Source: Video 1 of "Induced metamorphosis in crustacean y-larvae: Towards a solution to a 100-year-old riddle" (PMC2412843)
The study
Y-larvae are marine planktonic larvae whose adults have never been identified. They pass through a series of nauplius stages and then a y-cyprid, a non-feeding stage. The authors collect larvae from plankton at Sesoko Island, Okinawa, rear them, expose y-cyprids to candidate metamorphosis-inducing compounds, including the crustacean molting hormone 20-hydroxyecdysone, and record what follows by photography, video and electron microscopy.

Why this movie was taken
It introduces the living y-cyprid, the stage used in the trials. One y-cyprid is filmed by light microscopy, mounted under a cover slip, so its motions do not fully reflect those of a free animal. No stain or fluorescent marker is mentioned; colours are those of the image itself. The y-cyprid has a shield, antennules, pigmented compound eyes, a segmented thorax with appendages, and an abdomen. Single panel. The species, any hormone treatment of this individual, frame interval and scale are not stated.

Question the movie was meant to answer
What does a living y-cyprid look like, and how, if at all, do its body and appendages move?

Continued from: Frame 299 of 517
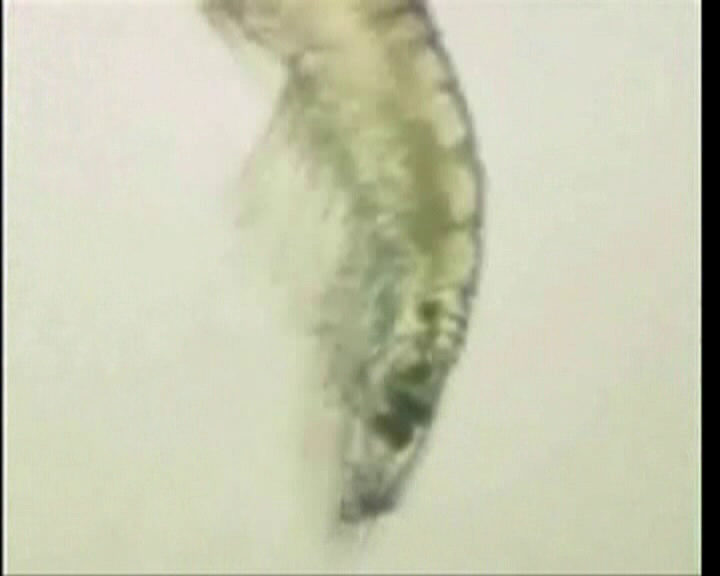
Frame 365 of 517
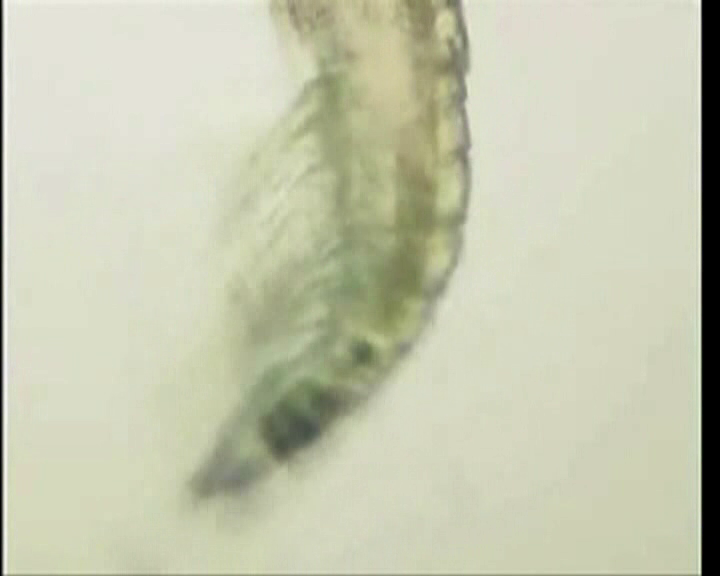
The y-cyprid keeps beating throughout this stretch, with at least two folds of the trunk to nearly a right angle in the middle of it. A straightening with the limbs held well clear comes first, then weaker bends. The abdomen next folds sharply under the spread limb comb, probably by ventral flexors, swings back to leave a wide gap, and folds sharply again. The limbs stay spread through much of this, so the abdomen can recover without dragging them along. Later a front bundle swings out several times while the bend is only moderate, and by now the limbs form a swept-back comb over a renewed flexion.

The deep folds centre at the short abdominal segments, between thorax and long telson, making them a likely flexible joint. The dark mass keeps its place inside the telson, so it is probably internal tissue or pigment.

The trunk shows little net travel along its length. A faint speck in the water at first drifts headward along with the larva, as a moving view would produce. It then runs tailward past the limbs by about a third of a body length while they beat, and the body moves far less. That fits limbs driving water backward, although the larva advancing or a drifting current could look similar.

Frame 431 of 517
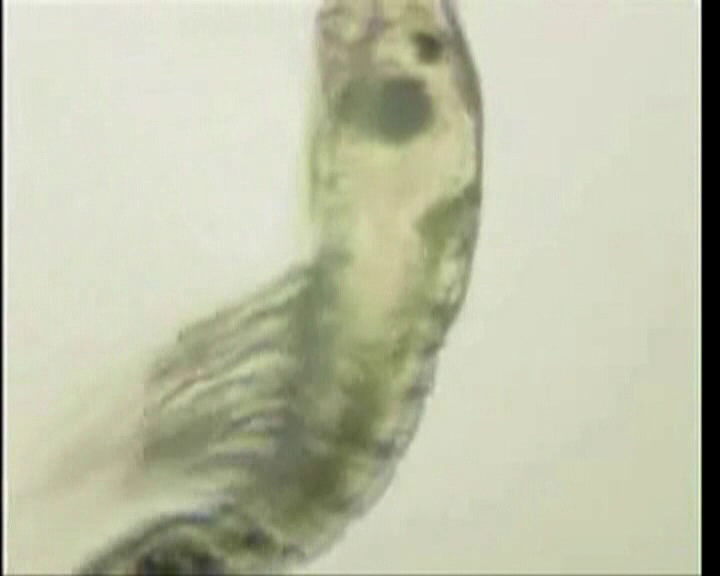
The y-cyprid makes one last quick front-limb beat and then settles into its longest quiet spell so far. A front bundle first stands out at right angles to the thorax, leans back into the comb, and the limb row lifts clear of the abdomen. From then on the comb and the strongly flexed abdomen keep almost the same pose through many successive pictures, with sharp bristle bases and only small shifts. This is a posture held between bouts, probably by sustained flexor tone; barnacle cyprids also wait between strokes when swimming (PMC13561081). The abdomen does settle further bellyward, but the thorax tips as well, so body pitch accounts for part of that.

Holding the limbs away from a bent abdomen shows that flexion does not require the limbs to fold against it.

Late in the interval the whole body shifts far tail-first in a few blurred pictures, opposite to the expected thrust, while the pose barely changes, so recentring is likely. The front limbs seem to lift slightly then, but blur leaves that unclear. The returned head again shows overlapping compound-eye lobes and a separate compact spot, still favouring a nauplius eye. The cuticle shows no sign of molting.

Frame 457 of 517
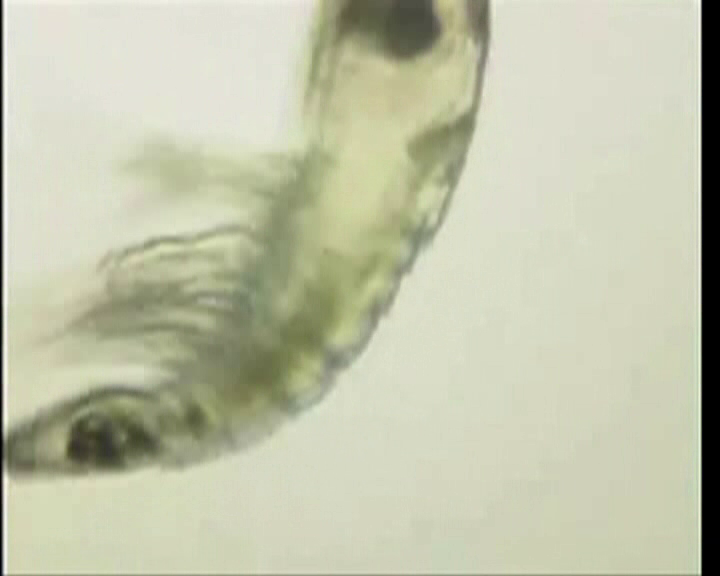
The y-cyprid ends its quiet spell and starts another recovery at the front of its limb row, again ahead of the hind limbs. For the first half or so the swept-back comb and flexed abdomen change only slightly. The hind part of the comb then closes onto the abdomen, and the front limbs blur and swing out quickly until a fine-bristled bundle stands nearly at right angles to the thorax. At that moment the hind limbs lie close along the abdomen, and only afterwards do they lift to reopen a gap. This repeats the front-to-back delay and fits separate control of successive limb pairs, though a regular wave is still unproven.

The bend eases into a smoother curve during the fast phase, probably by partial extension. The abdomen stays flexed as the hind limbs lift, so limb muscles could do that alone.

Headward travel begins as the hind limbs close and continues while the front limbs recover. The closing could supply thrust, but the forward swing of the front limbs should push the body backward, so gliding or a moving view probably contributes.

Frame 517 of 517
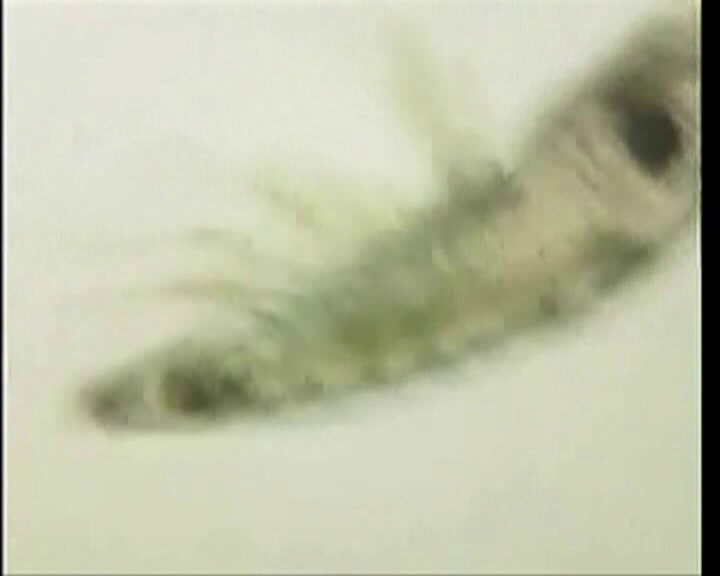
The y-cyprid ends the movie still swimming, with two more limb recoveries and a final trunk extension. The front bundle first leans back into the comb while the abdomen stays flexed, and the pose is then held for a while. The body moves headward and pitches toward its back mostly while the comb stays swept back and the trunk opens slightly, so gliding, the trunk or a moving view explains this advance better than a limb stroke. The front bundle then swings out while the hind limbs stay swept back, and leans back as the abdomen flexes deeper, probably by its ventral flexors. Last, a fast extension brings the trunk nearly straight, with front limbs upright and hind limbs trailing, again a front-to-back delay.

The tail tip looks split only when its outline is doubled by motion. Y-cyprids do bear paired short furcal rami (PMC9671813), which would overlap in this side view. As the head returns, one compound eye is sharp and a blurred dark body beside it is probably its partner.

Overall, this living y-cyprid moves by flexing its trunk and beating its thoracic limbs, loosely coupled and in bouts, behind a stiff shielded head. No antennule exploration or molting is evident, and the cover slip limits inference about free swimming.

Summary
The y-cyprid moves with two loosely coupled systems behind a stiff, shielded head: a flexible thorax–abdomen region and a row of bristled thoracic limbs. Ventral flexors and dorsal extensors probably bend and straighten the trunk, chiefly at the short abdominal segments ahead of the long telson, while muscles at the limb bases swing the limbs. Times are frame numbers, because the frame interval is unknown.

- 1–27: the larva holds a curl, straightens, then flexes sharply.
- 51–135: the front limbs beat repeatedly on a quiet thorax; the abdomen is out of view.
- 135–299: repeated trunk and limb strokes combine. Front limbs often swing out before hind limbs, and the body gains some headward ground while pitching toward its back.
- 299–373: at least two trunk folds reach nearly a right angle, and the abdomen can swing while the limbs stay clear of it.
- 375–449: the limbs and flexed abdomen hold almost one pose, the longest quiet spell.
- 451–517: front-first recoveries recur, with another hold between them, and the movie ends with a fast extension.

Headward travel is uncertain because the view may move. No molting is seen.

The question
The movie answers it partly. It clearly shows an active larva with a transparent shielded head, pigmented eyes, scalloped dorsal plates, bristled limbs and a tapering abdomen (1, 109, 225). Its trunk flexes and extends, and its limbs swing out and sweep back, in bouts separated by held postures (135–373, 375–449, 451–517). Frames 1, 287 and 517 show contrasting trunk and limb poses.

The movie does not resolve clear antennule movement, beat frequency, the muscles themselves or free-swimming performance. The cover slip, defocus, motion blur, repeated pictures and possible recentring limit these readings. One individual of unstated treatment cannot show what is typical.

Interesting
1. Backward somersault. Between 1 and 517 the body makes about one full turn, toward its back overall. Belly-side thrust could tip a confined animal this way. A water speck carried tailward past the beating limbs (331–341) fits backward-driven water. The turn is fairly clear, but its cause is a guess, and stage rotation is possible. Film free larvae against fixed markers, then compare chamber depths.

2. Front-first limb recovery, in bouts. Front limbs open before hind limbs (227–299, 453–457, 491–517), and beating stops for long holds. Krill-like paddlers beat in a wave from tail to head (PMC6837200), and barnacle cyprids wait between strokes (PMC13561081). I am moderately sure of the delay, but not of a regular wave or of which limbs lead the power stroke. High-speed tracking of each limb pair, followed by nerve-cord recordings or lesions, would test it.

3. Separate frontal pigment spot. A compact spot lies ahead of the overlapping dark lobes, which are probably the paired compound eyes (109, 121–125, 225). It could be a retained nauplius eye, giving a second light sense. I am moderately sure. Serial sections, opsin labelling and light-response trials after selective ablation would test identity and function.

